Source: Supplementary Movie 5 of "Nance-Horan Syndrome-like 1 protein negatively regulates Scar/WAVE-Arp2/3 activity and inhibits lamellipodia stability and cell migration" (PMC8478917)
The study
The authors investigate NHSL1 (Nance-Horan Syndrome-like 1), a poorly studied protein, and test what it does in cell migration and at lamellipodia, the thin sheet-like protrusions of migrating cells. They mostly use B16-F1 mouse melanoma cells, which make large lamellipodia on flat substrates.

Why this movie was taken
To map which parts of NHSL1 determine where it sits in the cell. Live B16-F1 cells express EGFP alone (negative control) or one of four EGFP-tagged fragments that together cover the whole protein. Grey level is EGFP fluorescence; there is no second marker. Five labelled panels: EGFP top left (top right is empty), NHSL1-1 middle left, NHSL1-2 middle right, NHSL1-3 bottom left, NHSL1-4 bottom right. Each panel has its own clock (min:s), about 10 s per frame; the longest runs to 05:29. Clips appear to differ in length, and a panel that has gone black has probably ended. Probably wide-field imaging, as in the companion movies. Scale bars 20 µm according to the matching figure.

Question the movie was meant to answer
Where in the cell is each NHSL1 fragment found over time, compared with EGFP alone?

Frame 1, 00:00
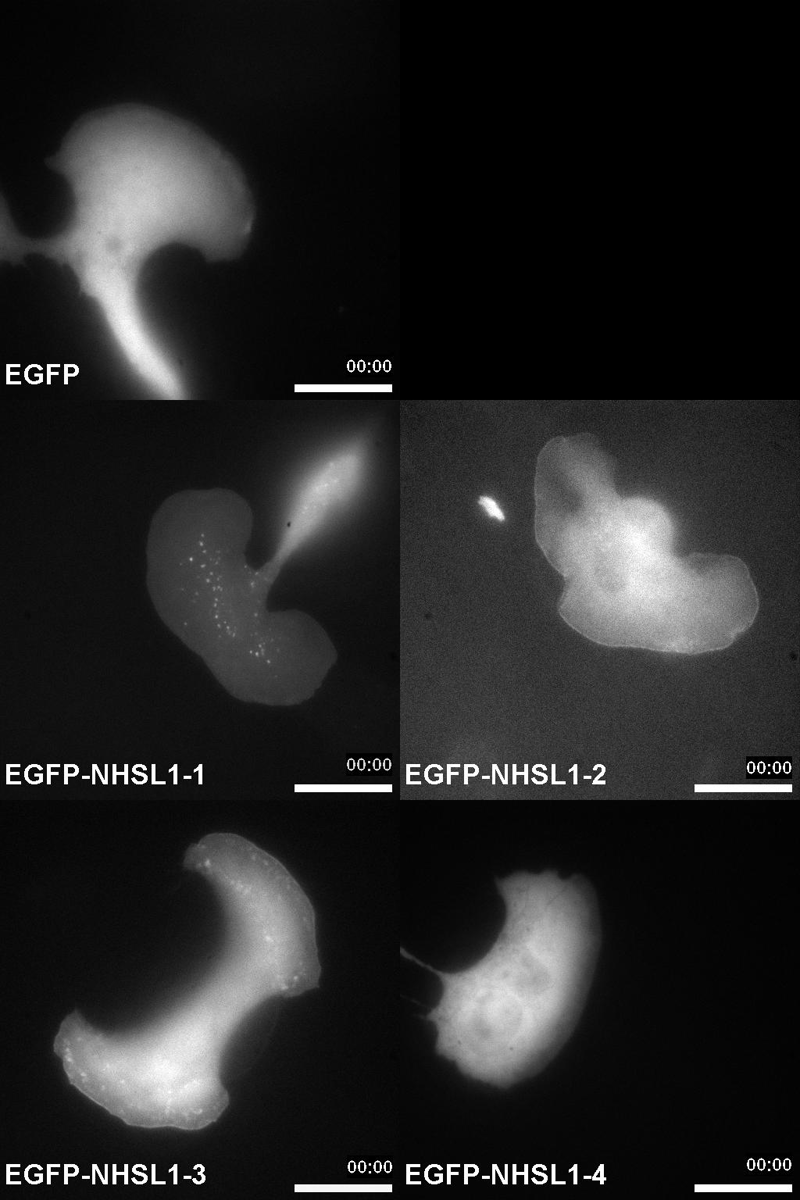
B16-F1 melanoma cells crawl by pushing out lamellipodia, in which, as known from other work, Rac and the Scar/WAVE complex activate Arp2/3 at the front membrane so that branched actin grows against it. A protein that binds the membrane or this machinery should concentrate in a thin line at the edge, whereas one held on vesicles or in clusters should form puncta. Splitting NHSL1 into four fragments asks which stretches carry such targeting information.

All five panels start with spread cells whose broad, smooth, convex margins suggest lamellipodia already in place; whether they are advancing cannot yet be judged. EGFP alone, with no binding partner expected, fills the cytoplasm and is brightest where the cell is thick, so only signal that departs from this pattern counts as targeting. NHSL1-1 gathers in puncta behind the front, without a clear edge line. NHSL1-2 traces the margin as a thin, fairly continuous line over a diffuse pool. NHSL1-3 does both, lining the edges of two opposed lamellipodia and forming puncta just behind them. NHSL1-4 resembles EGFP, diffuse with no edge line. Edge targeting therefore probably lies in the two middle fragments, and the coming frames will test whether it persists as the edges move.

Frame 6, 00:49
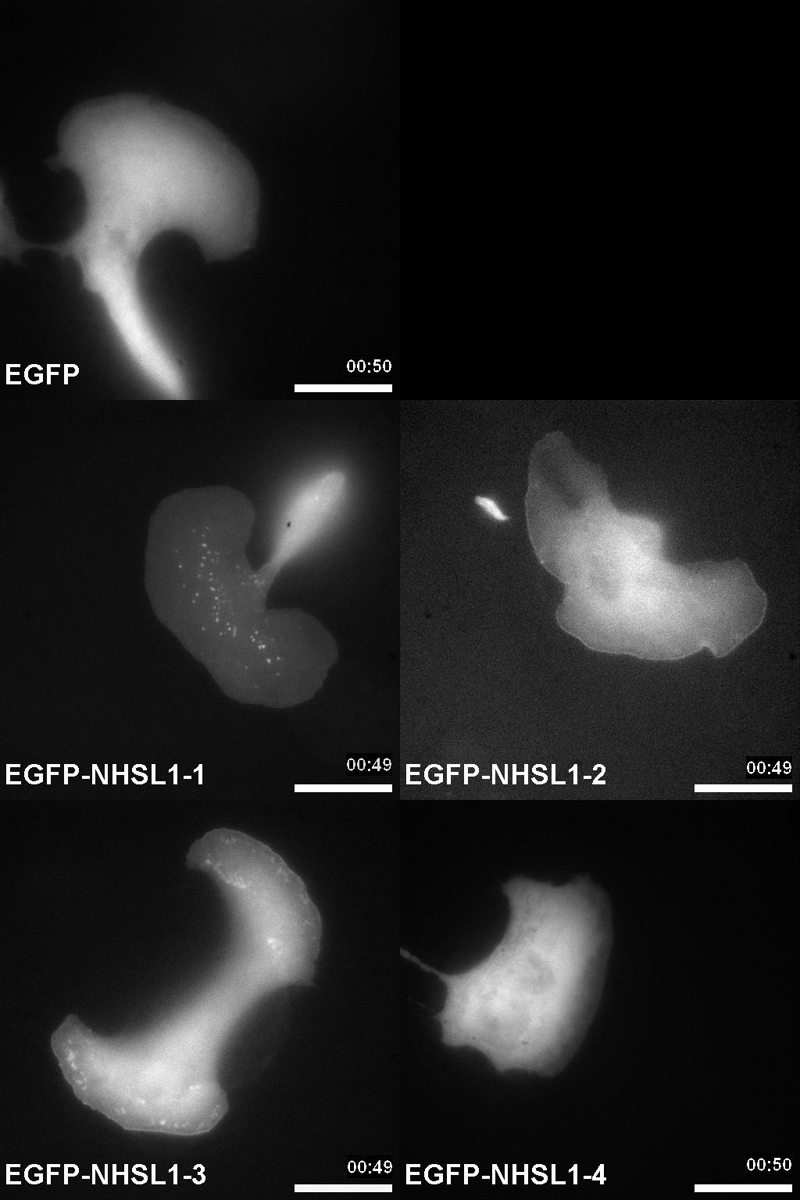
The lamellipodia are now seen to advance, so the test of edge targeting applies to working fronts. The EGFP cell's front moves out roughly 2 µm while its signal stays diffuse, showing that protrusion alone does not create an edge line. NHSL1-2 keeps its thin line as both lobes creep outward and the front of the larger, lower lobe buckles into a small notch. A line that travels with the membrane suggests continued binding to the membrane or the actin-assembly machinery there, though membrane folding could add signal at the notch.

NHSL1-3 also stays at both slowly advancing edges, with many puncta still just behind them. NHSL1-1 puncta shift but remain in the cell interior; its front barely moves (under 1 µm) while the thick, bright process behind it shortens by about 6 µm. The NHSL1-4 cell advances about 3 µm on one side as its flanks draw into concave arcs between pointed attachments, probably under contractile tension, yet its thin front stays dim and unlined. This strengthens the case for the middle fragments.

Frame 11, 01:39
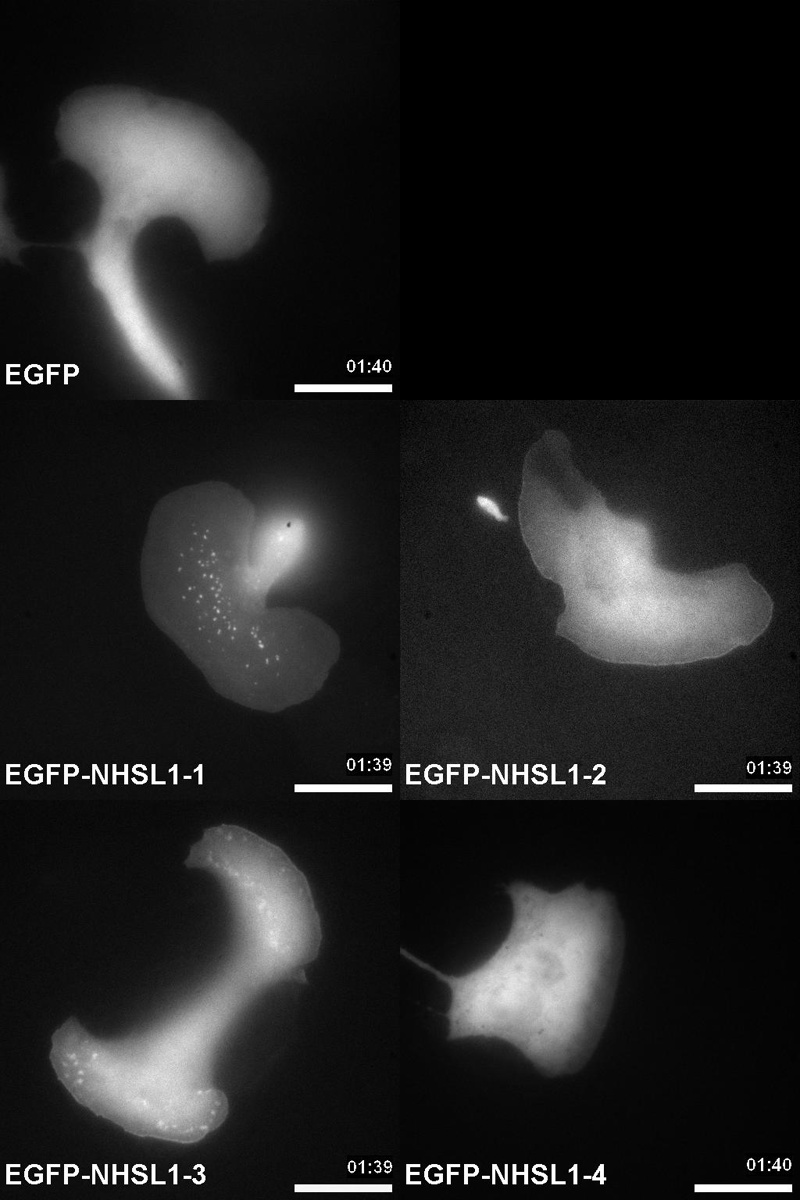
The NHSL1-1 cell is pulling in its rear. The thick, bright rear mass moves about 12 µm toward the flat sheet in 50 s, faster toward the end, and rounds up against it. This mass is probably the cell body, with the nucleus, rather than an empty tail, because it is far thicker than the sheet and no nuclear region can be seen in the sheet itself. Probably the rear adhesions have let go and actomyosin contraction or stored elastic tension draws the body in. The front gains about 1 µm, mostly near the end of the interval, so forward movement is only starting to pick up. NHSL1-1 puncta stay in the interior, and the front still has no clear line.

The notch in the lower front of the NHSL1-2 cell has smoothed into a continuous convex margin, yet the thin line remains there and along the other lobe as both creep outward. Local folding therefore cannot explain the edge signal. NHSL1-3 also keeps its edge line while its puncta rearrange and the bridge between its opposed fronts narrows by about a tenth, probably under opposing traction.

The EGFP and NHSL1-4 fronts each advance about 2–3 µm, comparable to or more than the lined edges, but remain diffuse. The differences in edge signal therefore do not simply follow protrusion speed.

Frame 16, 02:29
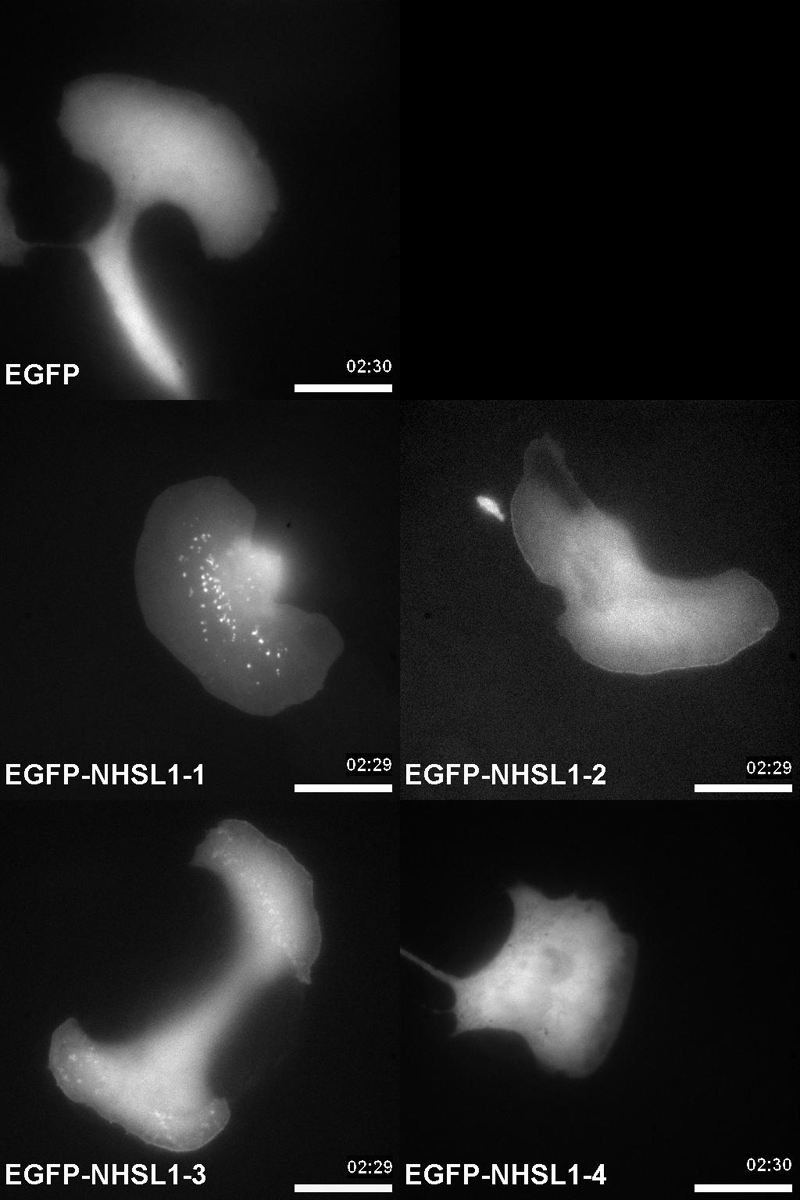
The NHSL1-1 cell finishes drawing in its rear, and its front speeds up as it does so. The thick body moves in by roughly another 8 µm, mostly in the first half of the interval, then slows as it merges with the sheet. The front gains about 1–2 µm, two to three times its average pace before 01:30. Releasing the rear may have freed the front, by easing tension or by driving cytoplasm forward, but the timing alone does not prove this. NHSL1-1 puncta now look brighter and crowd into a band ahead of the incoming body, probably pushed together by cytoplasm or brought into better focus. They still stop well short of the front, which has no clear line even at this higher speed.

NHSL1-2 keeps its thin line as the fronts of both lobes advance about 1–2 µm and the concave rear margin smooths, probably under tension. NHSL1-3 also stays at its advancing edges although its puncta become fainter, through dispersal, bleaching or defocus. The exception is the middle of its lower front, which stops, turns ragged and begins to lose its line. Edge signal therefore does not depend on prominent puncta, but may depend on advance. EGFP and NHSL1-4 remain diffuse while their fronts advance about 2–3 µm, again separating protrusion from edge targeting.

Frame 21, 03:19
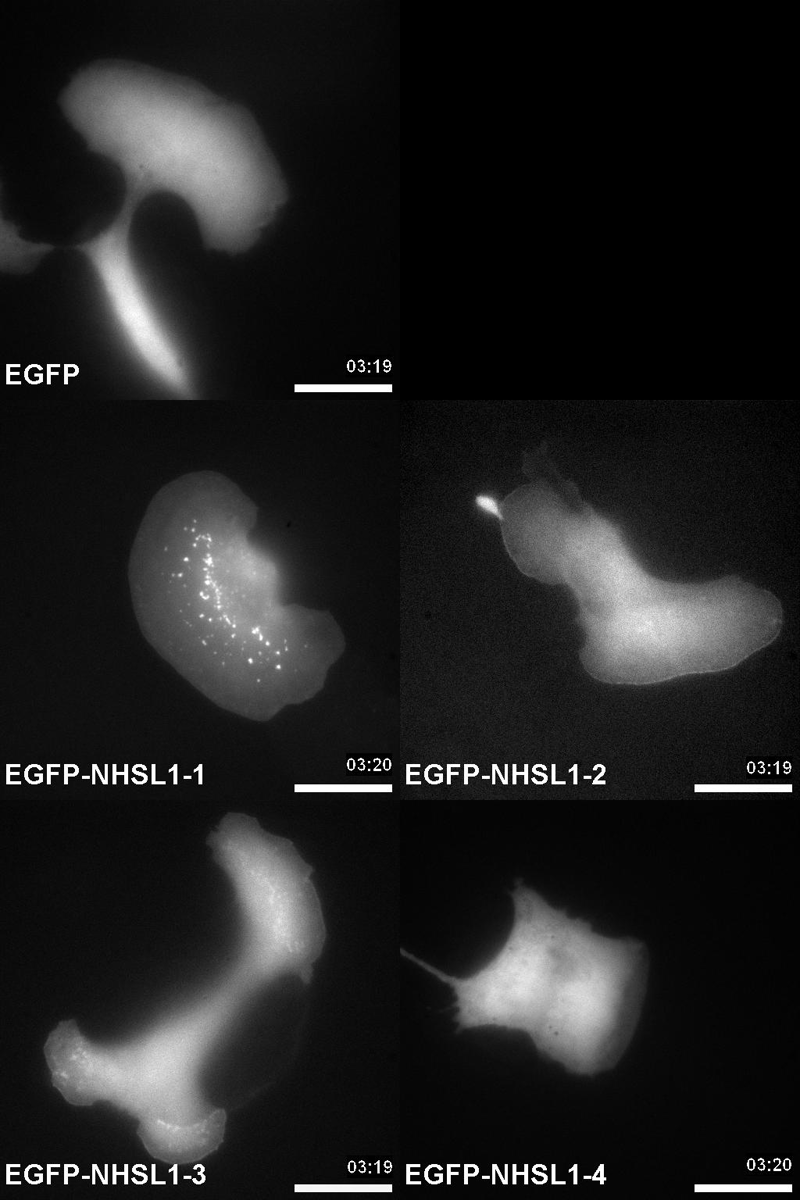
The NHSL1-2 and NHSL1-3 cells are breaking up broad fronts into separate lobes, so advancing and withdrawing margins can be compared within one cell. In the NHSL1-2 cell, the margin between the two lobes pulls back roughly 2–4 µm while both lobes advance about 2–3 µm. The thin line stays clear on the lobes but is hard to follow along the withdrawn stretch, suggesting a preference for protruding membrane. That stretch was lined at 00:00 and had already weakened by 02:29. A thin process at the upper end also collapses, probably through lost adhesion.

The lower front of the NHSL1-3 cell splits similarly. Its middle draws in by about 2.5 µm, probably as contraction overcomes protrusion there, and the line that ran along it is no longer visible. One remaining lobe advances about 2 µm and the other holds its position, and both keep edge signal with puncta behind. Both edge-targeted fragments thus fade from margins that stop advancing.

In the NHSL1-1 cell, the body that was drawn in flattens into the sheet, whose diffuse signal rises, as the front gains about 1–2 µm. Its puncta remain interior, so crowding by the incoming body has not moved them to the edge. EGFP and NHSL1-4 fronts advance about 2–3 µm, still unlined.

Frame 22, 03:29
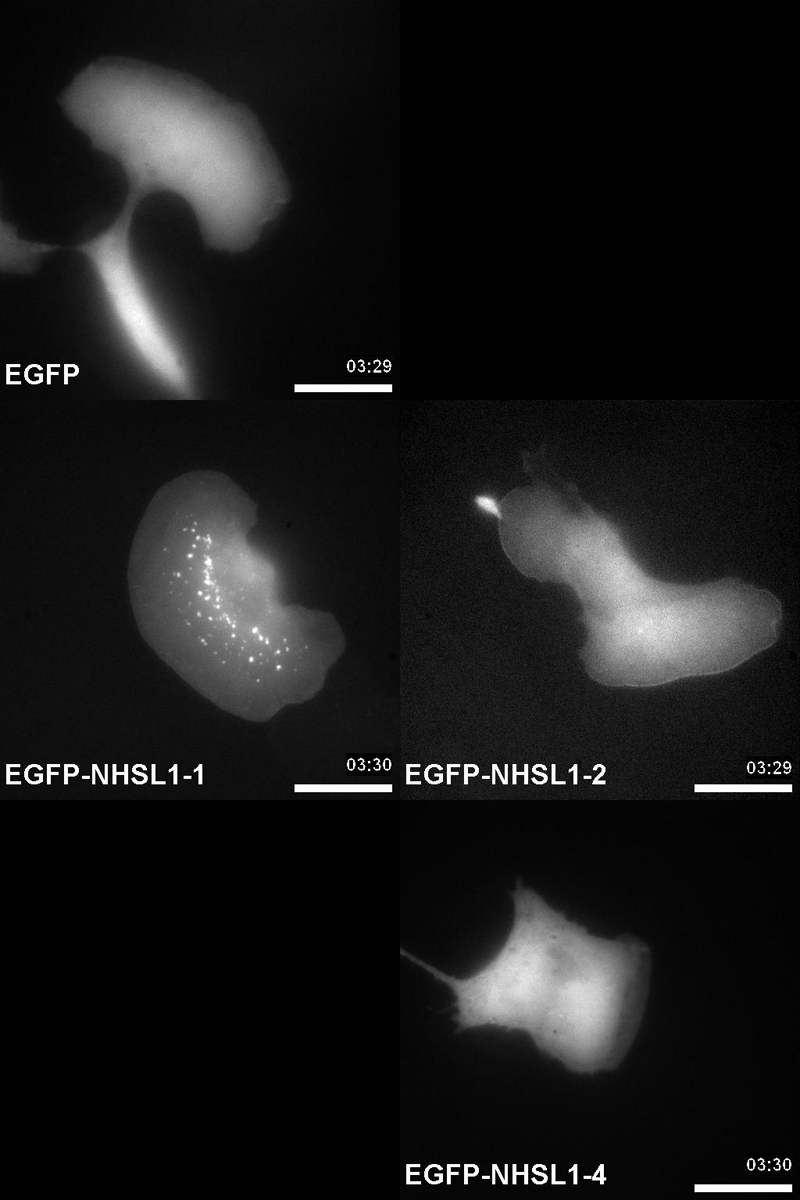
The surviving cells change little in these 10 s. The NHSL1-3 panel has gone black, most likely because its clip ended, so this says nothing about the cell or the fragment. NHSL1-3 was last seen at 03:19 on the edges of its lobes with puncta behind them, and whether the split lower front would have stayed divided remains unknown.

In the other cells, the EGFP, NHSL1-2 and NHSL1-4 fronts creep out by no more than about 1 µm, in keeping with their earlier slow protrusion. NHSL1-2 still traces its lobes as a thin line, while EGFP and NHSL1-4 stay diffuse. Individual NHSL1-1 puncta shift slightly, but their band keeps its place around the cell body and the front remains unlined. They are probably vesicles or protein clusters, moved by motors or cytoplasmic flow, but without a second marker this movie cannot tell which.

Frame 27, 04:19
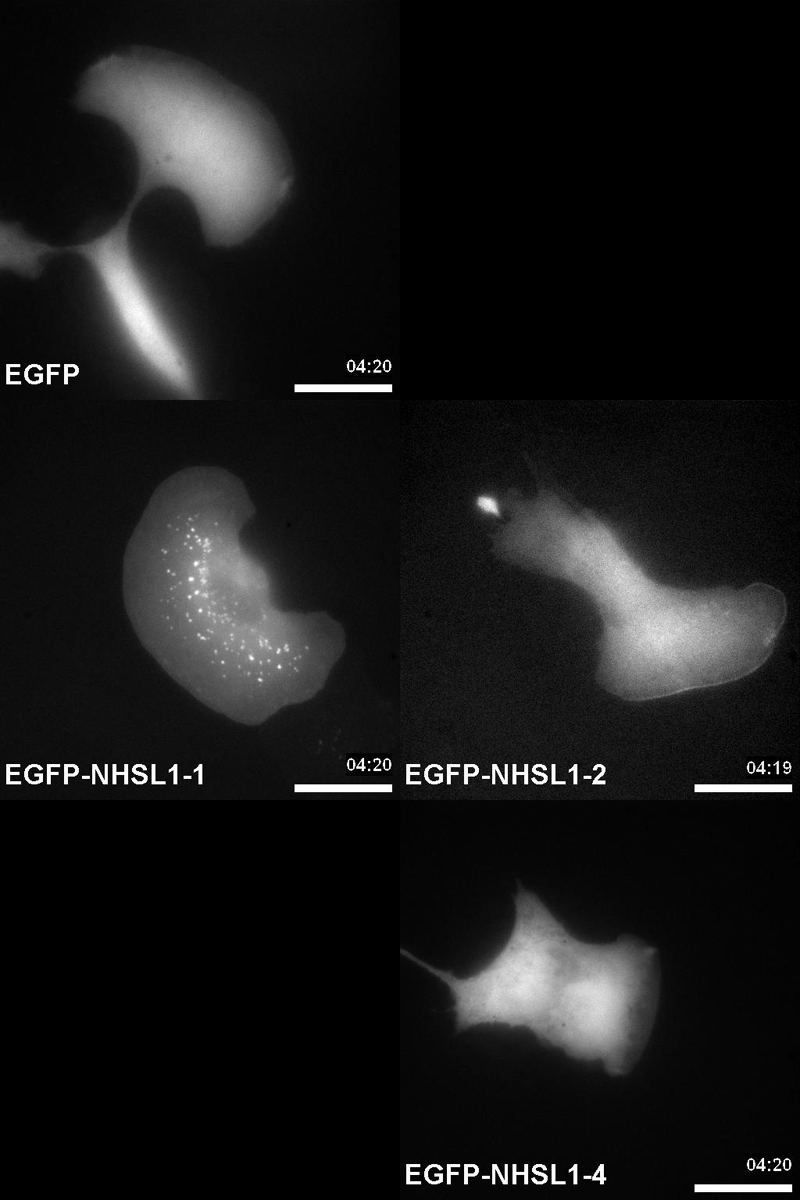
The NHSL1-2 cell is resolving its tug-of-war between two fronts, giving the clearest test yet of what its edge line follows. The upper lobe stays smooth and lined until about 03:49 while its tip creeps out roughly 2 µm, slowing steadily. The line fades to nothing between 03:59 and 04:09, as the advance stalls and the margin is still fairly smooth. Only then, by 04:19, does the margin turn ragged and start to slip back, with the lobe narrowing. The opposite lobe advances about 3 µm along its lower front and remains lined, although its flank toward the losing lobe withdraws by about as much. Probably actin assembly fails first in the losing lobe and contraction then wins. NHSL1-2 thus seems to mark active lamellipodial membrane rather than plasma membrane generally, although thinning or defocus could also hide a faint line.

In the EGFP cell, one wing withdraws about 4 µm while the adjoining front advances about 3 µm. A small bright patch at its margin, probably a ruffle, shows that folding can brighten an untargeted protein, but only locally. NHSL1-4 advances about 2 µm, still unlined. NHSL1-1 puncta become fainter, more numerous and more scattered, yet stay interior as its front gains 1–2 µm. A very dim neighbouring cell, probably expressing much less NHSL1-1, also comes to show puncta, so they are not peculiar to the bright cell.

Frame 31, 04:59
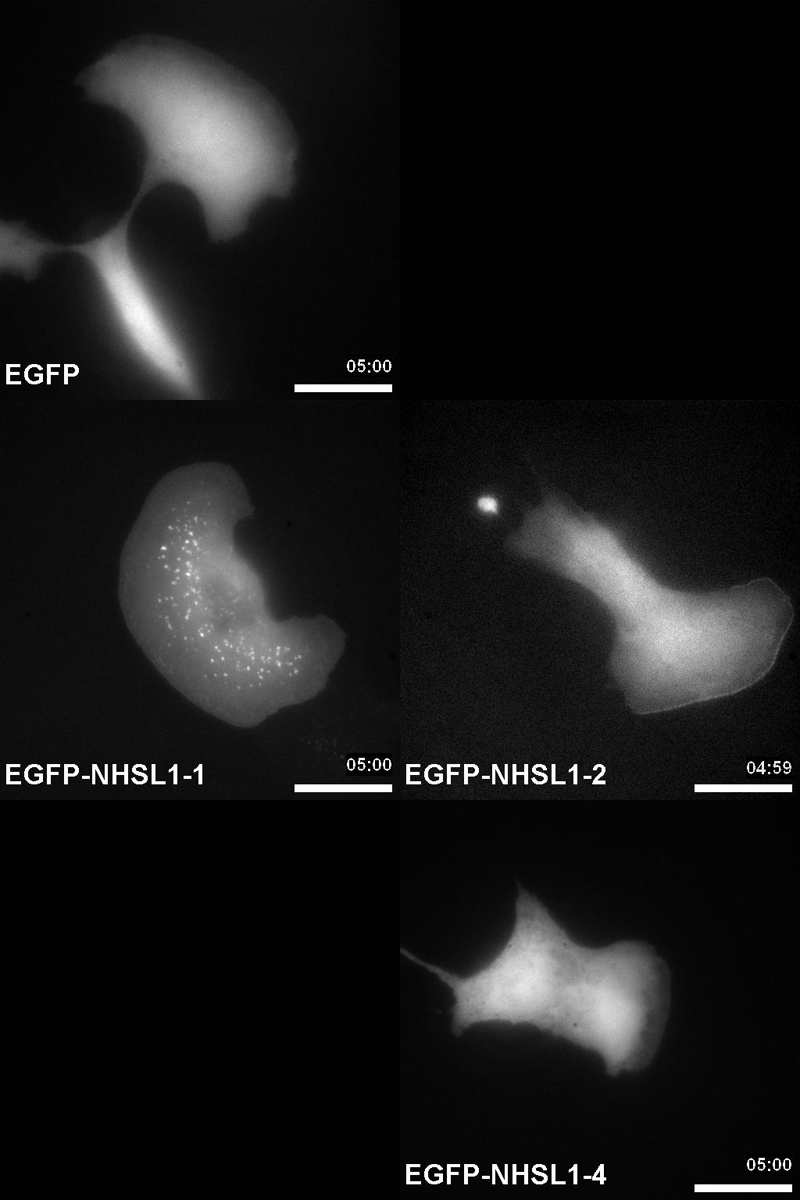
The NHSL1-2 cell is committing to one front. The losing upper lobe draws in by 3–4 µm, ragged and without a visible line, while the opposite lobe advances about 2–3 µm along its lower front, still lined. The flank of this winning lobe also pulls in about 2–3 µm and frays, and the line stops near the corner where advance gives way to withdrawal. This again fits binding to membrane where actin is assembling, probably through the front's actin-assembly machinery, although a faint line on the flank could be missed.

The EGFP cell starts to split its broad margin. Its top advances about 3 µm, but on the side the margin draws in by 3–4 µm into a concave notch, cutting off the lower wing, which narrows from about 14 to 9 µm. Probably contraction has overcome protrusion there. Neither the advancing nor the withdrawing stretch is lined, and the small bright patch at the margin shrinks, consistent with a ruffle. Front break-up therefore happens in a control cell too.

The NHSL1-4 cell widens its thin front sheet, gaining about 2 µm, and a bright fold at one corner flattens into a smooth margin. The sheet stays dim and unlined, so diffuse signal simply falls off where the cell is thin. NHSL1-1 puncta rearrange but remain interior while the front gains about 1 µm.

